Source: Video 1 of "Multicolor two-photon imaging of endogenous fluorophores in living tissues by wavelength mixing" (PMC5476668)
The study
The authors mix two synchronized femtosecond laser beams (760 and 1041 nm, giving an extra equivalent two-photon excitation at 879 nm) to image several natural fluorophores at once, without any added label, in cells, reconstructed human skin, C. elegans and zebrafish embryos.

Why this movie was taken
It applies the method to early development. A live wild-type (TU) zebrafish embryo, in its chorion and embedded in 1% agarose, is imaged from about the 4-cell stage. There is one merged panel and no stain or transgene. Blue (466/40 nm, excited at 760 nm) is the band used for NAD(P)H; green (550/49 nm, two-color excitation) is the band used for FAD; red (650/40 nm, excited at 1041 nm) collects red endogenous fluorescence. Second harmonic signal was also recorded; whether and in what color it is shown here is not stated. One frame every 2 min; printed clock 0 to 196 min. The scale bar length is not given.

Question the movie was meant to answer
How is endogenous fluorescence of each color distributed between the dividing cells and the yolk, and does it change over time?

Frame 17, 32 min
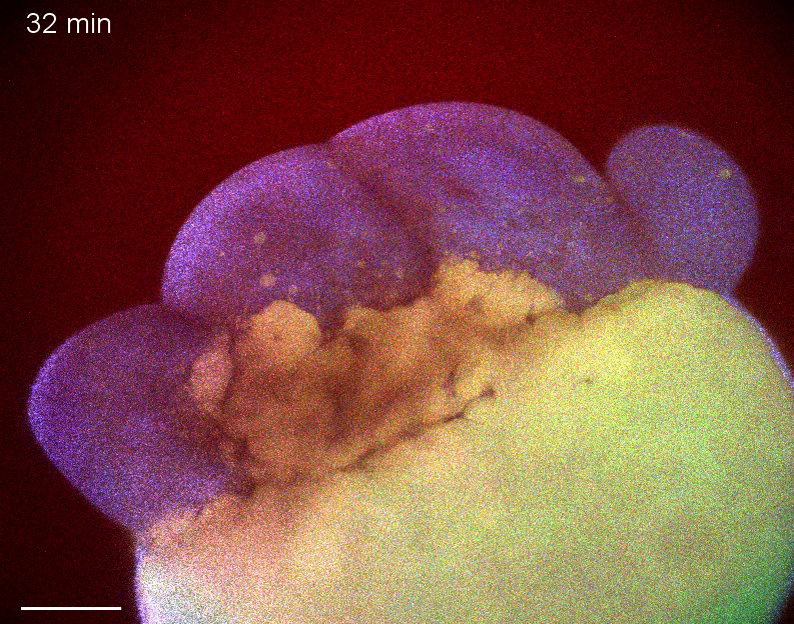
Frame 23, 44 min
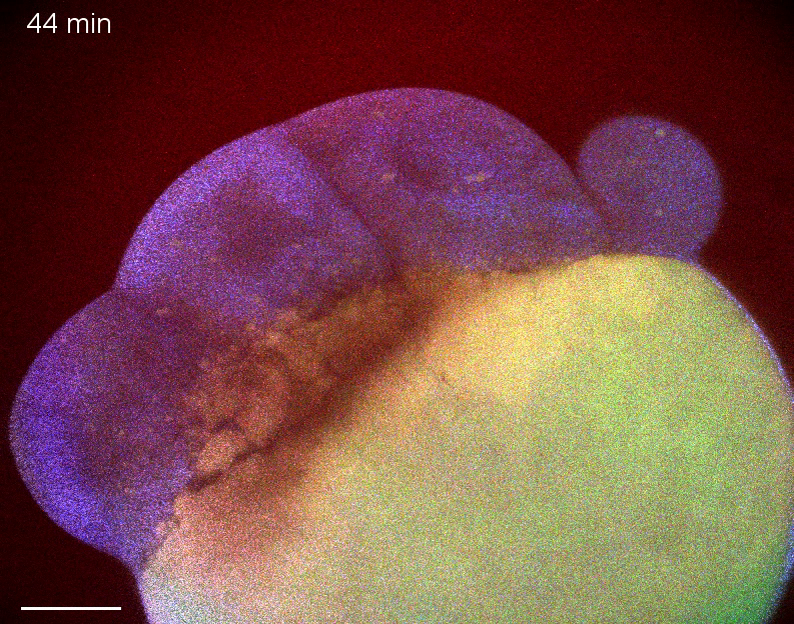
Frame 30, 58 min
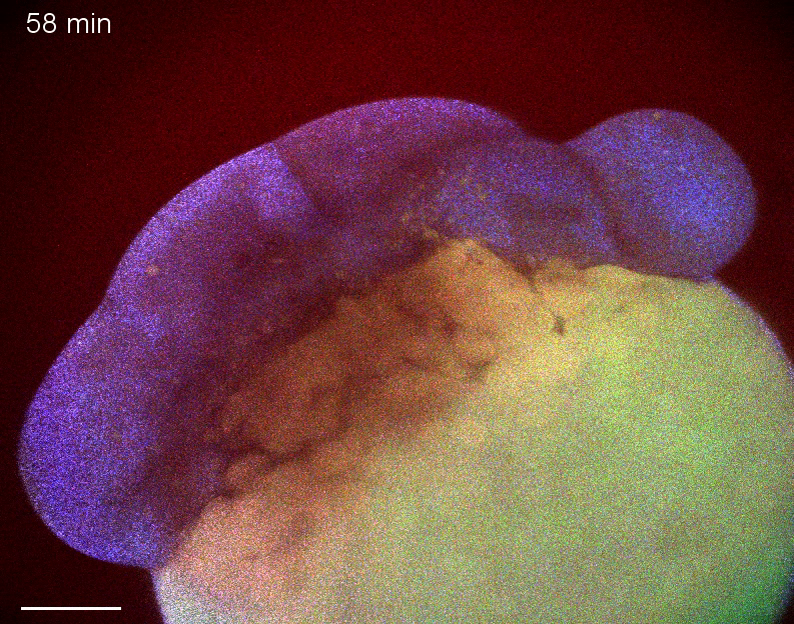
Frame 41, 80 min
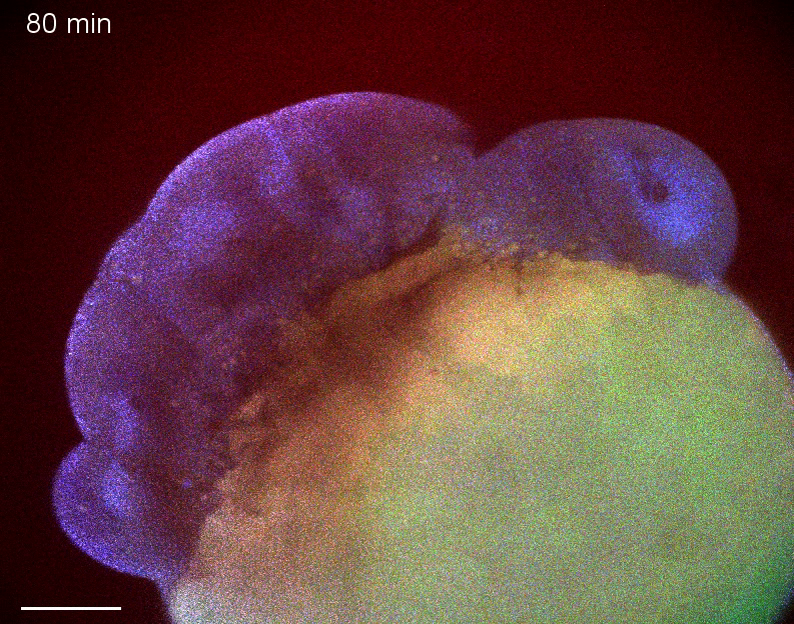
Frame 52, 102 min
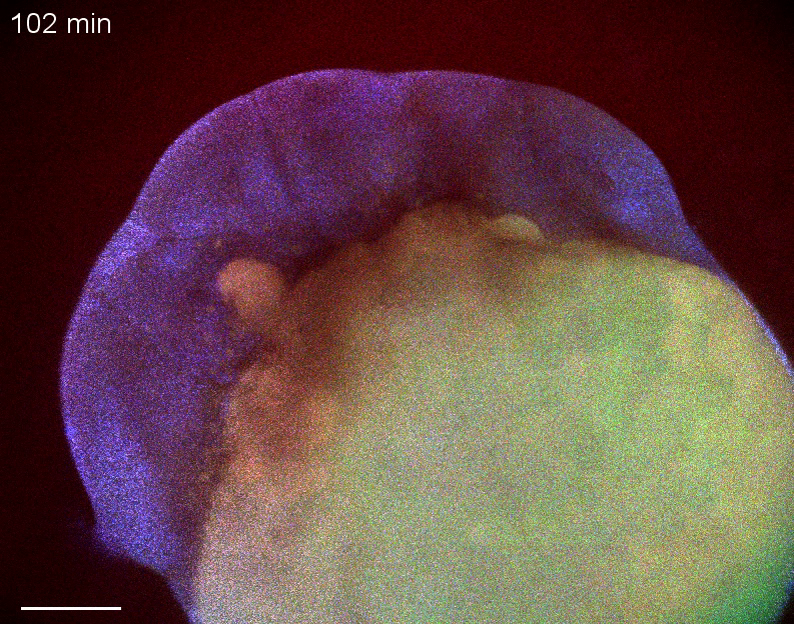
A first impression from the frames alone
Label-free paired spindle-like bodies in neighbouring blastomeres, offset by about 4 min. Seen: compact pairs of bright spots appear in two neighbouring cells from about 68 min. One pair is gone by 74 min and the other by about 78 min, and a furrow cuts across the first pair's axis by 76 min. The spots are near-white in the merge, unlike the orange or yellow yolk granules. Known: zebrafish spindles give second harmonic with a dim antiparallel midzone. Inference: the pairs are half-spindles. If so, this label-free movie times mitosis and shows neighbours already several minutes out of step while the cells are still large. At this age, standard zebrafish cleavage is nearly synchronous.

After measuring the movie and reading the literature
Neighbouring embryo cells divide minutes apart, without stain
In one unstained zebrafish embryo, the division spindles of two neighbouring cells show up white by second harmonic light, and one cell finished dividing about 4 to 6 minutes before the other; the paper identifies the spindle signal, and we found no mention of the lag.

First, what could not be tested: only the merge is released, in one plane, so the SHG channel alone at these frames, a volume series, a spindle marker and nocodazole are all missing. The lag rests on 1 neighbour pair in 1 embryo.

Early zebrafish blastomeres divide nearly together. The first reader saw paired white bodies in two neighbouring unstained cells and proposed spindles about 4 min apart. The spindles hold in 2 of 2 cells; the lag holds for the end of division, not its start.

The upper pair stands about 4-8 noise units above background from 70 to 76 min; the lower reaches 12-14 at 72 min and is gone at 74. Both brighten red, green and blue equally, as a white overlay does. The supplement says SHG is in white; the paper assigns SHG to mitotic spindles and shows such a pair in SHG alone. Another group filmed the same two-lobed signal through one zebrafish mitosis of about 8 min.

Against a simple offset, both pairs appear in the same frame, 68 min. The lower halves part from 17 to 26 px by 72 min; the upper stay at 16-19 px until 76 and reach 24 px at 78, but 24 px was also measured at 68 min in near-noise signal, so that readout is weak. Better evidence is the cell surface: the lower notch reaches 14 px at 76 min, the upper 19 px at 82. Blue clouds, which the paper reads as mitochondria, are clear at 76 and 80 min. Together these give 4-6 min, with 2 min sampling error. The upper pair dims and recovers, so the optical section or polarization affects its brightness; a plane effect remains possible for the whole lag, less likely.

The other movies cannot test this: Video 2 has no SHG and Video 3 is a larva. Later pairs in Video 1 show the signal recurs, not that neighbours lag.

The spindle signal is the paper's own. The lag is not mentioned in the passages read. Loss of synchrony is known in opened papers: pseudo-waves in zebrafish cycles 8-9 and asynchrony at the 16-32 cell division in medaka. What is left is a single earlier zebrafish example. A 2010 label-free lineage study, cited in a check but not opened, probably covers it with many more cells and should be read first.

Seen: spindles and a later exit in one of two cells. Untested: cause, any wave, and whether the upper cell started later or took longer. Volumes every 30 s with SHG alone would decide.

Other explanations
(1) Single-plane sampling or spindle turning relative to polarization makes U look longer-lived. For: U brightness dips and recovers; shared first frame. Against: notch and blue cloud are also later in U, though these too are seen in one plane. About 0.13 as the whole explanation; it probably affects brightness. (2) U spends longer in mitosis instead of starting later. For: same first frame, U visible about 10 min against about 4-6 for L. This is a form of the lag, about 0.3; 2 min sampling in one plane cannot decide. (3) Yolk granules, debris or hot pixels: against are neutral colour, pairing, and disappearance before or at furrowing; under 0.02. (4) Laser damage, chorion or agarose slowing one cell: untested; both cells furrow; under 0.1.

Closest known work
Nearest opened for the signal: PMC5533768 (passages): SHG time-lapse of one zebrafish spindle, same two lobes and similar duration; no neighbours compared. Nearest opened for the lag: PMC13680386 (passages): zebrafish cycles 7-9 meta-synchronous with pseudo-waves in 8-9 'as previously reported', sharp loss at cycle 10; later stages, fixed embryos. PMC3131289 (passages): medaka shows asynchrony from the 16-32 cell division; other fish. PMC5476668 (source): same spindles, no lag found. PMC4773431 (passages): only cites Olivier et al. 2010 Science. Lead from memory, not opened and not found: that paper maps spindles by SHG and reports that blastomeres drift steadily out of synchrony. Left as new against the opened papers: only a single pair of zebrafish neighbours, probably earlier than cycle 7, timed label-free with a 4-6 min exit lag.

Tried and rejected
A white-spot detector over the whole movie was swamped by yolk-border and rim pixels in early frames; limited to dark-green regions it recovers the later pairs but cannot count every mitosis, so no lag-distance or wave test was made. Spot brightness was rejected as a clock because U is non-monotonic. Video 2 cannot replicate the pairs, having no SHG. Searches for early zebrafish asynchrony gave no opened paper that measures this stage in zebrafish.

